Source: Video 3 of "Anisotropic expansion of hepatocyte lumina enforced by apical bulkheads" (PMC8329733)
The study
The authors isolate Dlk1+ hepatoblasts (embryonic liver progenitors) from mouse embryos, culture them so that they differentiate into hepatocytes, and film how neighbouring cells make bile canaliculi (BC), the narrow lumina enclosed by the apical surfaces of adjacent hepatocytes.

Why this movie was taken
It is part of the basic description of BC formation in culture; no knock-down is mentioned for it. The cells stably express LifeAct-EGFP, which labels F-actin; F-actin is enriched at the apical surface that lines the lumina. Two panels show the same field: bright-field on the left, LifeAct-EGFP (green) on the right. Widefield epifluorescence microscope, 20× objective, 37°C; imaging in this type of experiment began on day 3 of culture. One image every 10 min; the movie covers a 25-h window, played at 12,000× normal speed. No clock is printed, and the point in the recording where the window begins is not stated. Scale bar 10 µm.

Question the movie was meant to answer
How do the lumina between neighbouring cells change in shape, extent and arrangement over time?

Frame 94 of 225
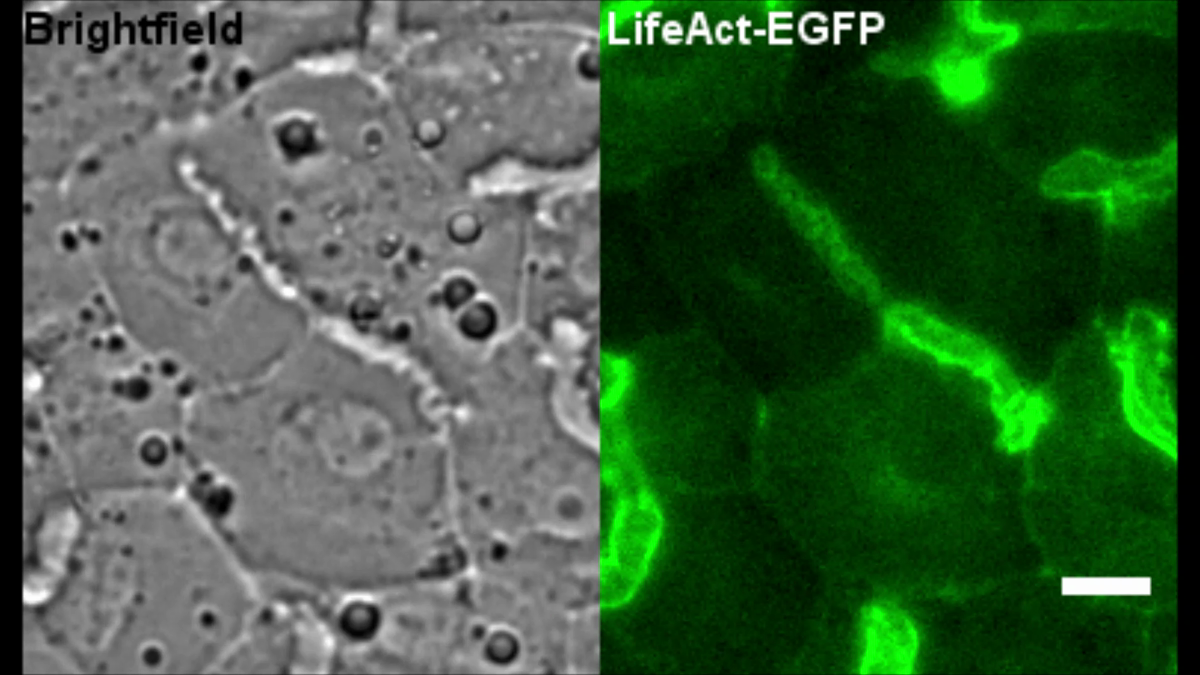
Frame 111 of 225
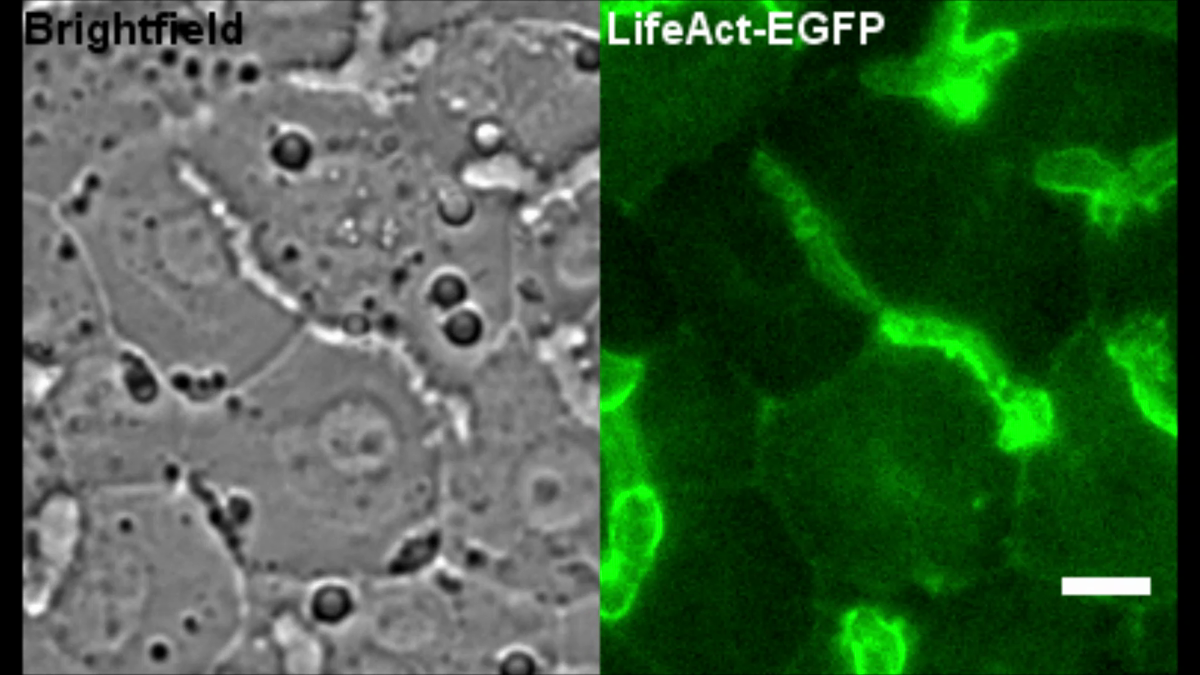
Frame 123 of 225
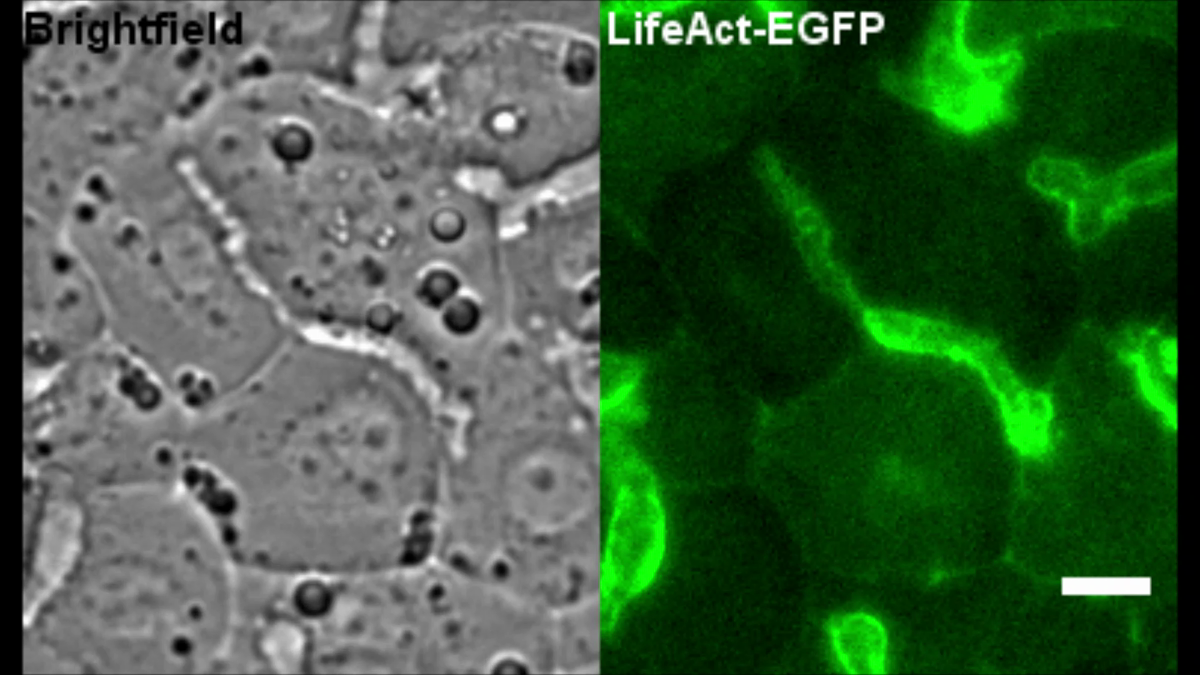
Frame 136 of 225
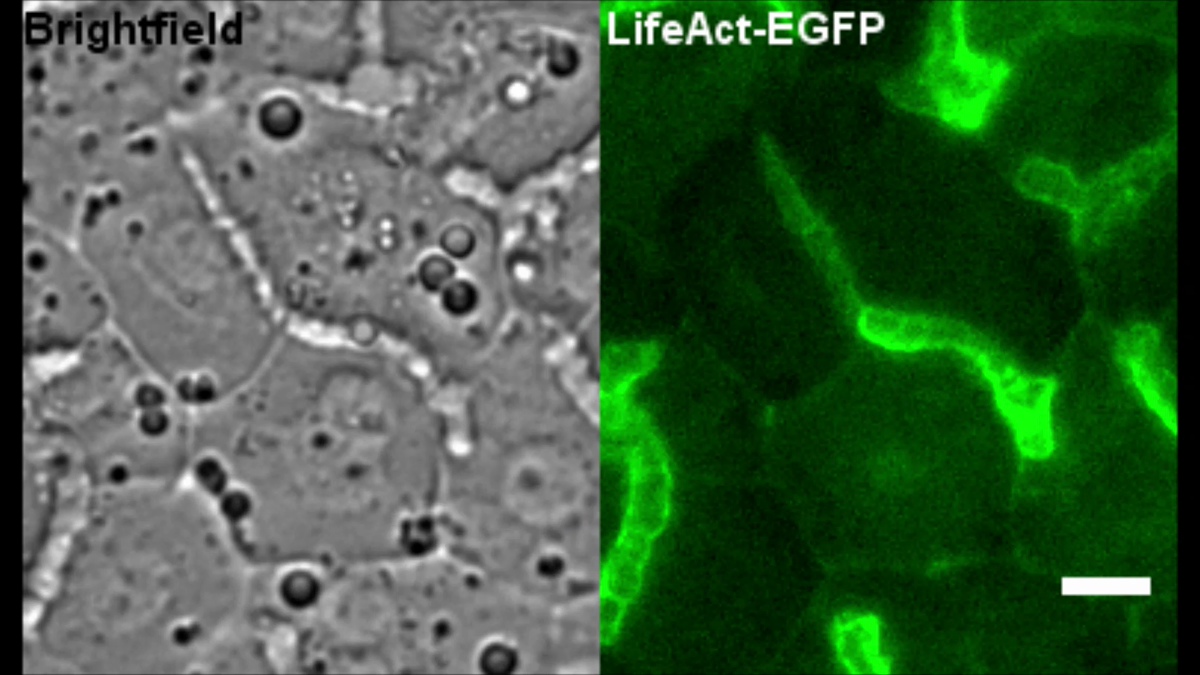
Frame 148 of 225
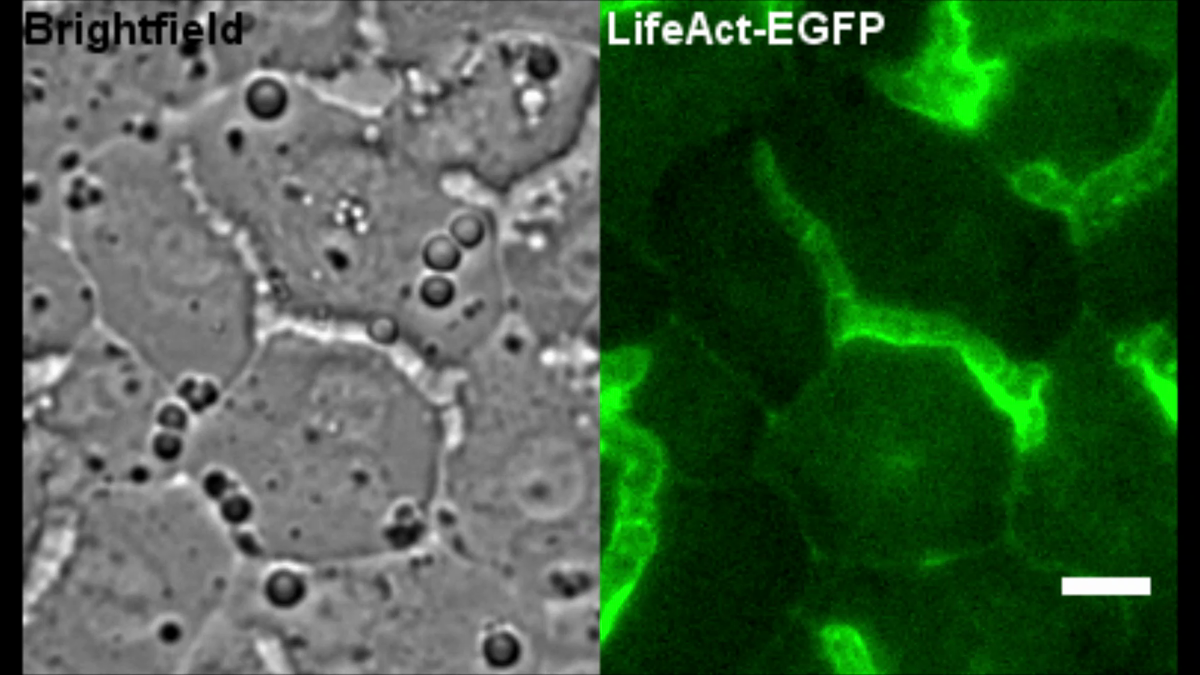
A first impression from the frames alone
The vertex swaps which two sides are collinear, and the bending starts before the actin cap breaks. Seen: early on (frames 1-84) the upper and lower lumina lie almost on one straight line, and the border between the flanking neighbours meets them as the stem of a T. The line bends by about frames 97-116. By frames 166-225 the lower shaft and the third border form one smooth arch around a rounded lower neighbour, and the upper lumen has become the stem. The cap at the vertex breaks only at 141-148. Known: in cell sheets, vertex angles report the balance of tension along the meeting borders. Inference: the lower neighbour's apical cortex may become the most tense surface, or that cell may gain pressure. This force imbalance could prepare or pull open the three-cell junction, so the geometry might predict where lumina join.

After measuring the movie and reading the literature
Bile canaliculi bend at the junction before joining
At one meeting point of three cultured liver cells, two bile channels lying in a straight line grew until their ends touched, bent over about four hours towards a three-way star, and only then did the actin wall between them visibly open.

First, what failed: bending before opening is seen at 1 of 2 scorable vertices, and the tests of cause (laser cuts, ROCK inhibition, many nodes) cannot be run on these movies. In Video 4 the one comparable node keeps a local angle of about 162° until frames 136-144 and changes to 143° only at or after lumen invasion. Four other movies, seen as sparse frames, gave no clearly scorable node.

At the Video 3 vertex the bend is real. Of 225 frames, 150 are distinct images. Two fits agree that the upper-lower angle starts near 180°, stays below 165° from frame 103 and reaches 113-120° by about frame 140. The actin cap looks unbroken to frame 140, fails at 142-143, and a shared chamber with a spur into the third border is seen by 148-153; this was judged by eye. The lead is 26 images, about 4.3 h.

The claimed swap of collinear sides is overstated. The lower-third angle ends at 126-148°, not 180°: a T becomes roughly a Y, and the smooth arch is the lower cell's outline.

One step was missed by the reader. The dim gap between the lumen ends closes from 5.1 µm to 0.6 µm in frames 85-96 and zero by 97-102. Smaller or transient bends, to about 162-172°, are already measured in frames 34-96, so abutment and bending are near-simultaneous rather than strictly ordered.

The force reading is not established. The lower cell rounds, but mostly before abutment, and its projected area shrinks, which does not favour swelling. Its wall actin does not rise against the facing wall, but LifeAct is partly saturated and differs between cells, so tension cannot be read from it. Near-120° angles suggest similar tensions. Its other vertex could not be scored.

The source paper pictures this field in Fig. 2b, straight then bent then arched, and says lumina fuse or branch once they span the contact. Fig. 1 and Table S1 add nothing on it. The passages read give no angles or order. PMC9930133, opened, treats canaliculus mechanics, without vertex angles in the passages found. Searches found no such measurement in hepatocytes; lumen fusion mechanics in other tissues is known in general.

Most likely this is ordinary contact rearrangement as growing lumina meet at a vertex. What remains new is one measured time course; no cause, and no rule for other vertices, is shown.

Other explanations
(1) Lower neighbour's apical cortex becomes the tensest surface and pulls the junction open (about 15%). For: it rounds and the bend leads opening here. Against: lower/upper wall LifeAct is 250/222, 225/206 (123-142), 182/162, a steady ratio of about 1.1; near-120° angles imply similar border tensions. Neither is decisive: 14-15% of pixels saturate early, and LifeAct level differs between cells (cytoplasm 50-68 against 33-45). Its other apical vertex could not be scored (scatter 6-24°, mis-locks).
(2) Lower neighbour gains pressure (about 5%). Against: projected area falls from about 650-700 to 600-615 µm² (seven hand-traced frames); height unseen.
(3) Passive traction by moving neighbours, with bend and opening unrelated (about 25%). For: cells move throughout, small bends precede abutment, V4 shows no lead. Not excluded.
(4) Artefact (about 5%). Drift does not change angles, duplicates were removed, the bend is visible in both channels. A small opening above or below focus before 142 is possible at 20×, NA 0.5.

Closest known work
Nearest opened: PMC8329733 (source, opened). Same event and shapes in Fig. 2b, and 'span the contact, then fuse or branch'. Left as new: only the measured angle course and the order gap closure, bend, cap opening, at one vertex.
PMC9930133 (opened by keyword): bulkheads as contractile elements opposing bile pressure; branching points excluded from bulkhead counts; the passages found had nothing on vertex angles.
Abstract openings only: PMC12238380 (lumen nucleation and fusion in organoids, pressure against cell mechanics; other tissues), PMC8445475 (hydro-osmotic coarsening of lumens; fluid exchange, not geometry), PMC13741950 (tricellular junction opening in fly follicle cells, adhesion and contractility), PMC11888364 (tricellular junctions under tension).

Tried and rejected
Free ray fit of the third border before frame 97: locked on the lumen's lower edge; restricted sector and ridge paths used instead, still uncertain. Right-hand vertex of the lower lumen: scatter 6-24° and mis-locks, no conclusion. V4: by eye the long-range shaft angle seemed to fall before opening, but the local fit says at or after, so it is counted against. Kymograph gap ratio: confounded by vertex placement and saturation, replaced by ridge-path gap length. LifeAct as tension proxy: rejected for saturation and expression differences. Cell outlines: hand traced, seven frames, not repeated. Not run: automatic scoring of cap breakage; recoil, inhibitor and many-node tests are impossible here.

